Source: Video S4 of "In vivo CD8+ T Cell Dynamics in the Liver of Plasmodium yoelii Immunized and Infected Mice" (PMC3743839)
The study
The authors use intravital confocal microscopy of the exposed liver in anaesthetised BALB/c mice to follow CD8+ T cells in naïve mice, in mice immunized with attenuated malaria sporozoites, and after transfer of T cells into infected mice.

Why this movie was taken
It is one of a set comparing CD8+ T cells in naïve and immunized livers. This mouse was immunized intravenously with Pyuis4(−) sporozoites, a genetically attenuated P. yoelii, and given two boosters; imaging was about 2 weeks after the second booster. Red: CD8+ T cells, surface-labelled in vivo with anti-CD8a-PE. Green: hepatocyte mitochondria (MitoTracker). Blue is not explained in the caption; it may be the Hoechst nuclear stain used elsewhere in the study. No vessel marker is listed for this movie. Single panel, a 2D time sequence (XYT) of 48 frames; the printed clock runs from 0 to 1 min 16.6 s, so about 1.6 s per frame. Scale bar 20 µm.

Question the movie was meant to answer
What shape do CD8+ T cells have in the liver of an immunized mouse, and do they move or stay in place?

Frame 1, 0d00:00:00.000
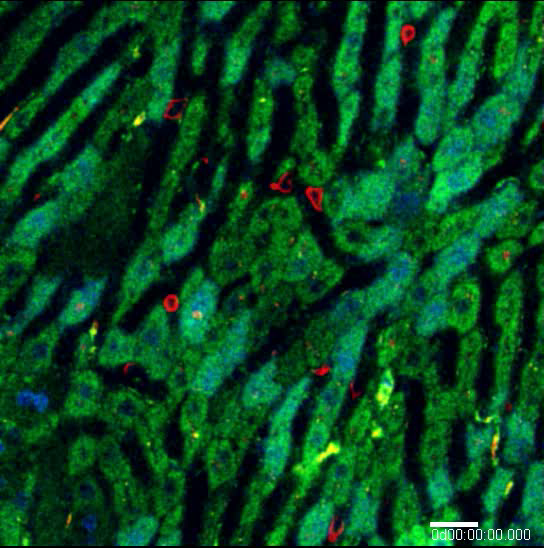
This is living liver: hepatocytes, marked by MitoTracker in their mitochondria, stand in plates separated by sinusoids, the narrow capillaries that appear here as unlabelled dark channels, many of them barely wider than a lymphocyte. Sinusoidal endothelium is known to be fenestrated and to lack a conventional basement membrane, so T cells in the blood can probe hepatocytes without fully leaving the vessel. Sporozoites infect hepatocytes, and CD8+ T cells primed by attenuated parasites can recognise parasite peptides on MHC class I and help eliminate infected cells. This mouse has been boosted twice but no parasite is marked, so the movie probes how CD8+ T cells behave in an immunized liver: do they crawl, stay put or wash past in the blood?

At the start, roughly ten CD8+ cells are scattered singly, mostly in or beside the sinusoids. Anti-CD8a outlines their membranes, giving hollow profiles about 6–10 µm across. A few are round, but others are triangular, angular or drawn out, and one beside the central hepatocyte group has a small knob-like extension. Such shapes suggest adhesion or crawling, though squeezing by the vessel or an oblique optical section could also produce them. One frame cannot show whether they move.

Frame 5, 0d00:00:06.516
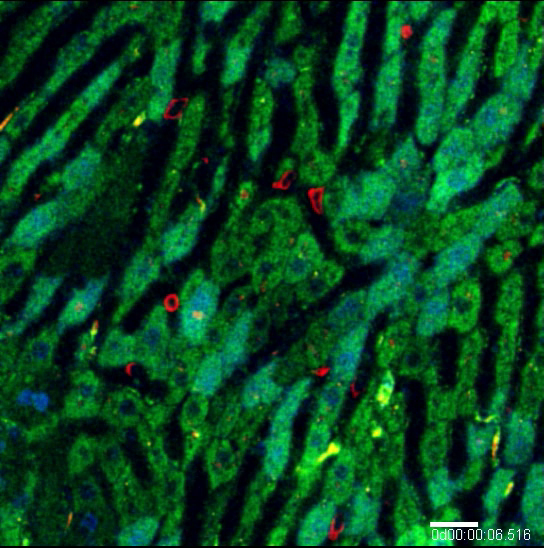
The CD8+ T cells are being held in the sinusoids rather than washed through. Every clearly outlined cell present at the start is still beside the same hepatocytes 6.5 s later. Blood in mouse sinusoids typically moves at tens to hundreds of µm per second, so a free cell would have left the field. Adhesion to endothelium or Kupffer cells, probably through integrins such as LFA-1, could hold them; LFA-1 binding to ICAM-1 is known to keep liver-resident CD8+ T cells in sinusoids (PMC10839007). Simple lodging in a narrow capillary is not excluded.

The triangular and four-sided cells largely keep their angular outlines, so these are not momentary distortions of passing cells. The knobbed cell's outline shifts by about 1 µm. The uppermost cell changes from a hollow ring to a filled disc of about half the area, while the round cell stays a ring and the hepatocytes do not change. That cell has therefore probably moved up or down within its vessel, so that the optical section now grazes its cap, rather than the whole tissue shifting or the cell rounding up. Crawling remains open: at a typical 10 µm/min, a T cell would advance only about 1 µm in this time.

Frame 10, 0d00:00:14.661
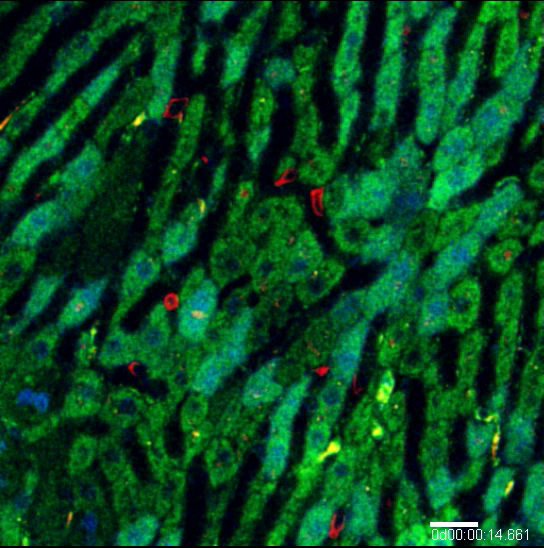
Two behaviours now separate: most CD8+ T cells remain held in the sinusoids, while another appears to pass through. At about 9.8 s a small hollow CD8+ cell is visible in a sinusoid near the field's edge, absent 1.6 s before and after. Blood transit explains this best because nearby hepatocytes barely change; its intact outline suggests it was not moving at full flow speed as it was scanned. It also shows that the local circulation can still carry T cells, making retention of the others more meaningful.

Being held does not mean being immobile. A faint, thin cell, V-shaped with its point at the rear, has advanced about 2 µm along its sinusoid in 8 s, a pace that fits crawling and is far below blood flow. The triangular cell extends its front by about 1 µm into a narrower, four-sided profile, and the knobbed cell tapers and edges about 1 µm away from the side bearing its knob. These are probably actin-driven changes in adherent cells. The uppermost disc almost disappears without moving sideways, probably because that cell is slipping out of the optical section. The round cell stays a ring of unchanged size, its centre only partly filling.

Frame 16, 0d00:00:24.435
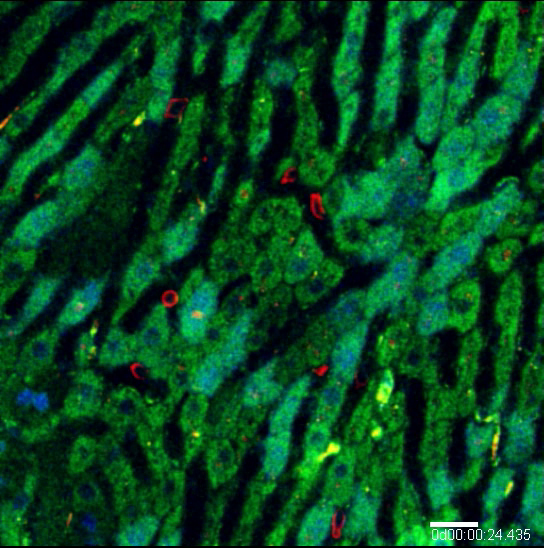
Several of the retained CD8+ T cells are crawling, so being held in a sinusoid does not mean being immobile. The formerly triangular cell draws in its rear by about 2 µm while its opposite end creeps forward about 1 µm, shifting its body along the channel as neighbouring hepatocytes stay in register. With its earlier lengthening, this resembles a crawling cycle: actin probably extends the front, then myosin contraction pulls in the rear. Its pace, around 10 µm/min, is far too slow for blood flow. The faint, thin cell advances another 2 µm, and the cell in the wider sinusoid moves just over 1 µm.

The neighbouring knobbed cell pulls its bright process nearly 3 µm toward its body while its other side gains about 1 µm, as expected of a uropod being drawn up behind a slowly advancing cell. CD8a is brightest at the trailing end of this cell and of the triangular one, which fits polarized crawling with crowded membrane at the rear. The four-sided cell stays in place, so motility differs between cells.

The uppermost cell is gone by 24.4 s. Its profile had shrunk in place, so it more likely slipped out of the optical section than was swept away. The round cell shifts 1–2 µm, still as a ring.

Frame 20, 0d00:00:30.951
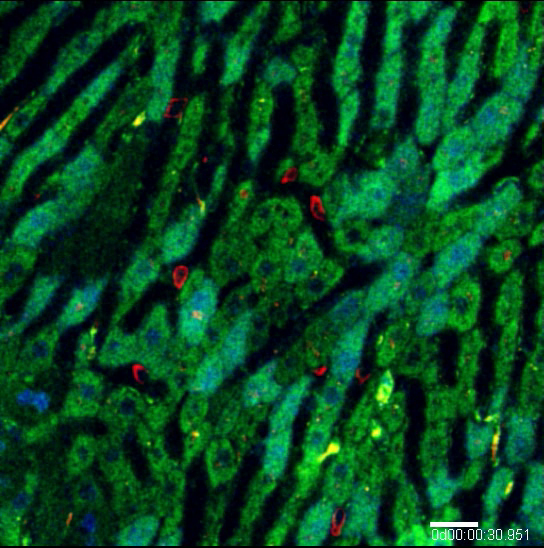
The round CD8+ T cell breaks from its resting place and slides about 10 µm along the sinusoid, so retention can be temporary and can end abruptly. It barely moves at first, then covers roughly 8 µm in about 3 s and slows to under 1 µm/s, while neighbouring hepatocytes stay in register. Peak speed, near 3 µm/s, is much faster than typical T-cell crawling (about 10 µm/min) yet slower than free blood flow. Adhesion bonds probably gave way and blood pressure pushed the cell against whatever is now braking it.

Its ring is drawn into a teardrop, about 10 µm long, with the tapered end trailing. A membrane tether still anchored at the rear would produce this, but so would squeezing by the narrow channel; a brief active lunge is less likely.

The faint, thin cell crawls on by about 2.5 µm in roughly the direction the round cell is being pushed. The formerly triangular cell and the cell in the wider sinusoid shift by only about 1 µm or less, and the four-sided cell stays put.

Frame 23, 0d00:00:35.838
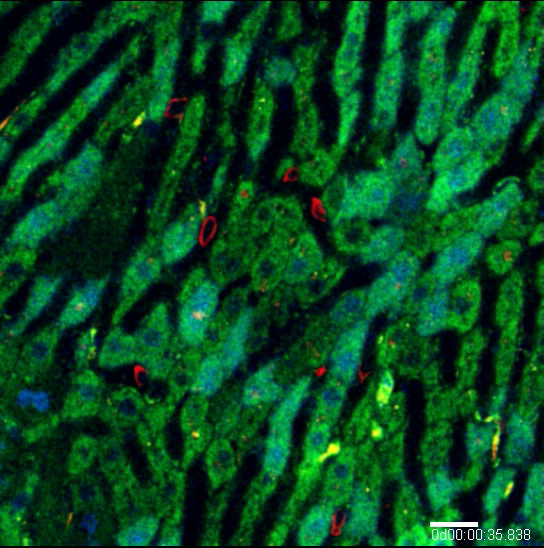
The freed CD8+ T cell is carried on along its sinusoid in steps, travelling about 22 µm in 4.9 s. It slows from roughly 3 to 2 µm/s, then jumps about 15 µm in the last 1.6 s, averaging some 9 µm/s. That pace rules out crawling and points to blood pushing the cell against an uneven brake, probably short-lived adhesion bonds, friction with the narrow wall, or surges in local flow.

The trailing taper disappears at once, so a lasting membrane tether now looks unlikely. The cell becomes a smooth oval, finally about 12 µm long and aligned with the channel, as expected if the sinusoid is squeezing a soft lymphocyte.

The other clearly outlined CD8+ cells stay beside the same hepatocytes. The triangular cell, the thin cell and the cell in the wider sinusoid creep less than 1 µm each, in line with slow crawling but near the limit of what can be measured in this time. Release is therefore local to one cell, while its neighbours keep their grip.

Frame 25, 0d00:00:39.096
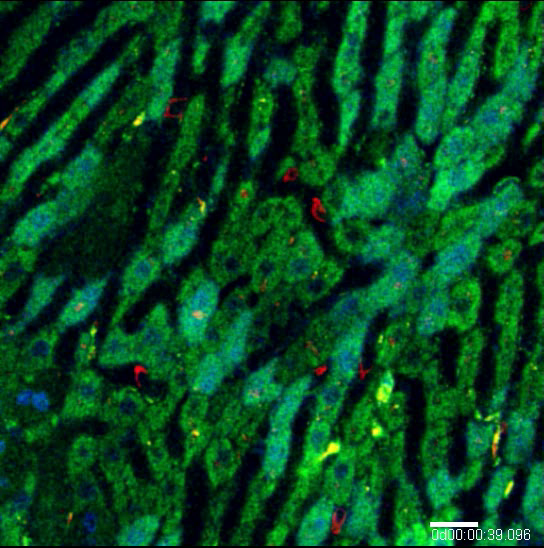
The freed CD8+ T cell has left the imaged stretch of sinusoid, completing its change from retained cell to one apparently carried off by the blood. It is gone by 37.5 s and does not reappear at 39.1 s, while the hepatocytes lining its channel stay in register, so a general focus shift does not explain the loss. Leaving the field within one 1.6 s interval would require more than about 50 µm/s, possible in a sinusoid once braking ends. A slower cell could simply have followed its vessel out of the thin optical section, so its final speed is unknown.

The other clearly outlined CD8+ cells are not dislodged with it. The faint, thin cell gains about 1.5 µm along its sinusoid. The formerly triangular cell looks more hooked, bright at its trailing end and thin toward its front, but does not advance measurably in 3.3 s. The knobbed cell, its process now drawn in, has nearly stopped. The four-sided cell's outline fades and opens on one side without its body moving.

A patch of CD8a signal is also emerging farther off, beside a thin structure bright in both the anti-CD8a and MitoTracker channels. A T cell may be entering the section there.

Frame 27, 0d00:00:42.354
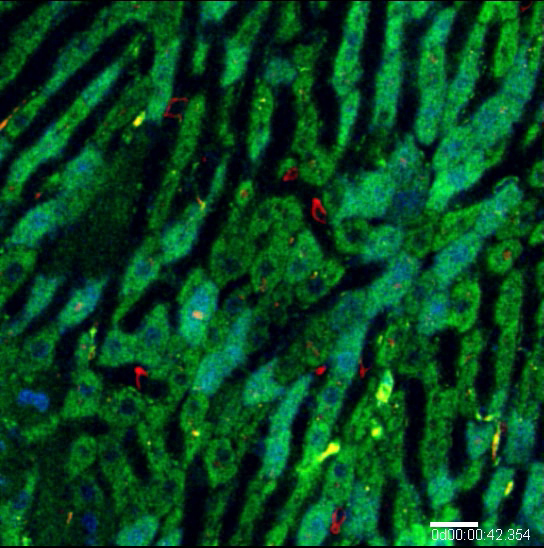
The remaining CD8+ T cells stay held in the sinusoids after their neighbour's departure: over 3.3 s, each clearly outlined cell remains beside the same hepatocytes. The cell in the wider sinusoid moves by about 1 µm at most, and the others by less, as expected for such a short time even if they are crawling. No cell enters to replace the one that left. Since several of these cells have already moved along their walls, adhesion explains their persistence better than passive lodging.

The formerly triangular cell's hooked outline nearly closes into a narrow teardrop, and the four-sided cell's faded outline becomes more complete on its open side, both without their bodies moving. Such quick recovery argues against lasting remodelling of the cell cortex; small changes in how the thin section cuts an uneven membrane are likelier. The cell in the wider sinusoid keeps a bright cap at its trailing end with two fainter arms ahead of it, probably the two sides of its own membrane seen in section. The elongated and angular shapes themselves persist, so staying in place does not require these cells to round up.

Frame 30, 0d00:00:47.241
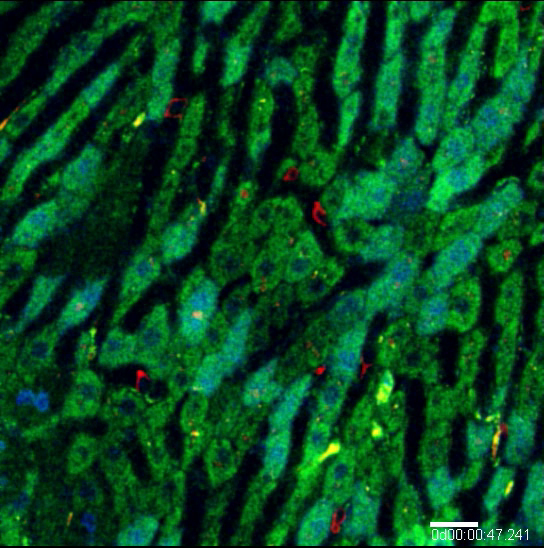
The remaining CD8+ T cells are still held in their sinusoids while some crawl along them. Over 4.9 s none detaches, so the earlier release stays an isolated event.

The formerly triangular cell beside the central hepatocyte group reopens from a closed teardrop into a hook, repeating a shape it showed a few seconds ago. Its trailing tip and its leading end both move about 1.5 µm along the channel, so the whole cell has advanced rather than merely contracted. The faint, thin cell gains a similar distance in roughly the opposite direction, and the cell in the wider sinusoid about 1 µm. Each step alone is near the limit of what can be measured, but all three continue their earlier direction, as active crawling would.

The knobbed cell, now a small rounded ring, and the four-sided cell stay where they were. The patch of CD8a signal beside the thin structure bright in both channels becomes clearer, so a further T cell has probably come into the section there. Adhesion is the likelier hold, since angular, moving cells keep contact in channels that could carry another cell away.

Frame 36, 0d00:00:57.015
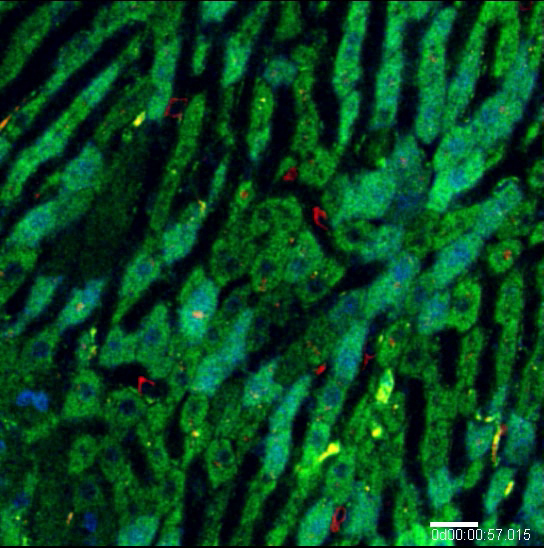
Three CD8+ T cells now crawl clearly, showing that much of the retained population is motile. Over 9.8 s the formerly triangular cell draws its trailing end forward by about 2 µm beside central hepatocytes that stay in register, while its leading end hardly advances, so the cell shortens. Myosin-driven contraction at the rear would explain this phase, which follows its forward step a few seconds earlier.

In the wider sinusoid, both ends of another cell move about 2.5 µm the same way, near 15 µm/min. It looks like an arch over a rounded unlabelled space. The bright cap lies at its trailing end, so the arch is probably the rear and sides of the cell's own membrane around its unlabelled interior, although a curve around another, unlabelled cell could look similar. The faint, thin cell, now Y-shaped, advances about 4 µm, more than 20 µm/min.

The knobbed cell stays in place and its small ring fills to a dim disc, probably as it slowly leaves the section. The four-sided cell is fixed, and no clearly outlined cell detaches. Retention therefore includes both stationary cells and steady crawling.

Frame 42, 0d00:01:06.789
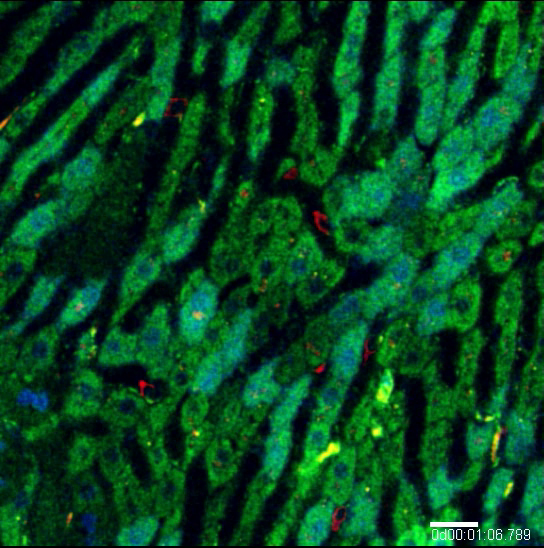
The formerly triangular, hooked CD8+ T cell keeps crawling. Its leading end now extends by about 3 µm while its trailing end follows by nearly 2 µm, beside hepatocytes that stay in register. This follows an interval in which only the rear moved, so the cell alternates front extension with rear retraction, as expected of actin-driven crawling on an adhesive wall. Over the two intervals its body has moved about 3.5 µm in 20 s, near 10 µm/min.

In the wider sinusoid, the arched cell regains a compact bright cap with slender arms and moves another 1.5 µm or so in its earlier direction. Its shape therefore varies while its progress continues, which favours crawling over probing in place. The faint, thin cell lengthens forward along its sinusoid and its body advances about 3 µm. Its trailing end moves up too, so this is travel and not only more of the cell entering the section.

The knobbed and four-sided cells stay where they were, and no clearly outlined cell detaches.

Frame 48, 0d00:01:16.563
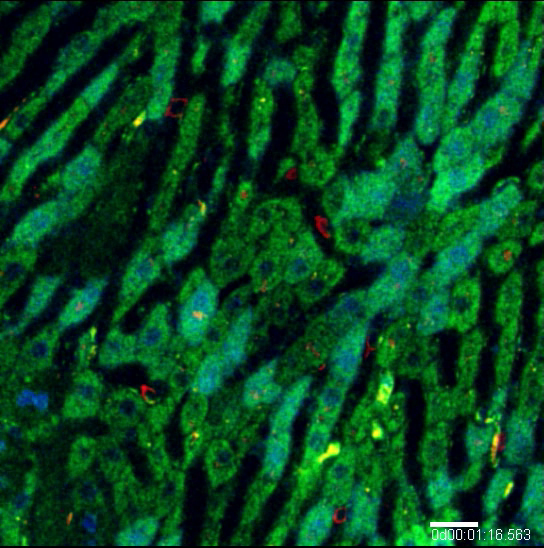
The formerly triangular, hooked CD8+ T cell keeps crawling to the end, advancing another 2 µm or so beside hepatocytes that stay in register. Over three successive intervals it has moved about 6 µm in 29 s, some 12 µm/min in one direction, which fits actin-driven migration on an adhesive wall better than pushing by blood.

In the wider sinusoid, the arched cell moves nearly 2 µm farther, and the faint, thin cell about 1 µm. The lowest cell draws up the bright stalk at its rear by about 3 µm while its front holds. As its front has crept about 5 µm since the start, uropod retraction in a slow crawler is likelier than a focal change. The wedge-shaped cell below the central hepatocytes has dimmed steadily in place to a thin line, probably leaving the section. CD8a signal beside the thin structure bright in both channels spreads farther along it, as if a T cell were sliding over it. The four-sided cell stays fixed.

Across 77 s, this immunized liver mostly retains irregularly shaped CD8+ cells, some stationary and some crawling, while a round one was released. Whether they recognise parasite antigen is not shown.

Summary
Liver plates let blood-borne lymphocytes patrol: narrow sinusoids run between MitoTracker-marked hepatocytes, bringing CD8+ T cells close enough to survey them. Here most of roughly ten CD8+ cells were held against flow for much of the 77 s. Since several of them crawled, adhesion is likelier than passive lodging. One cell appeared only at 9.8 s, probably in transit. A round cell stayed until about 26 s, then slid away at 1–9 µm/s and was gone by 37.5 s. The uppermost cell shrank in place and was lost by 24 s, probably by leaving the section.

The triangular cell became hooked and travelled about 12 µm (10 µm/min). The cell in the wider sinusoid also moved about 12 µm, and the faint, thin cell about 19 µm (15 µm/min). The knobbed cell drew in its process, shifted about 5 µm by 39 s, then stopped. The lowest cell crept about 5 µm and pulled up its rear stalk in the last seconds. The four-sided cell stayed fixed.

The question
Partly answered. CD8+ cells here are mostly irregular: triangular, four-sided, hooked or branched, with a few round (0 s). Some change shape as they move; the triangular cell becomes hooked by 39 s. Most crawlers carry their brightest CD8a at the trailing end, as expected of a polarized cell with a uropod. They neither all move nor all stay. Comparing 0, 24, 47 and 76.6 s shows three crawling at roughly 10–15 µm/min and one more slowly, while the four-sided cell holds its place throughout. The round cell, present at 24 s, is gone at 39 s. Limits are the single optical plane, the 77 s duration and the few cells. In the study's naïve-liver movie, CD8+ cells are mostly rounded and a touching pair stays in place for about 8 min. That fits a change with immunization, but the movie is a slower three-dimensional recording of one mouse, so the difference cannot be firmly attributed.

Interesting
1. The hooked and thin cells crawl in roughly opposite directions. The round cell shows which way blood pushes in its own sinusoid, and the thin cell moves nearly parallel to that path, while the hooked cell moves largely against it. If neighbouring sinusoids share this flow, one cell crawls upstream, suggesting patrol independent of flow. The opposing movement is clear; upstream crawling is a guess. Test: image fluorescent plasma or beads with T cells, and block LFA-1, which holds resident memory CD8+ cells in sinusoids (PMC10839007).

2. The rounded cells were the ones that came and went: the transit cell, the released cell and the uppermost cell, while most irregular cells stayed. In other work, circulating effector-memory CD8+ cells in liver are rounded and move freely, and resident memory cells are amoeboid and crawl (PMC7527534), so two such populations may be mixed here. This rests on three rounded cells and no memory marker. Test: relate shape to dwell time across many cells, with CD69 and CX3CR1 staining and integrin blockade.

3. CD8a signal becomes clearer from about 37 s beside a structure bright in both the anti-CD8a and MitoTracker channels, and shifts along it by 76.6 s. A T cell may be contacting a Kupffer cell, but autofluorescence or antibody uptake could contribute. Confidence is low. Test: add a Kupffer-cell marker and an unlabelled control, image in 3D, then deplete Kupffer cells and measure T-cell retention.

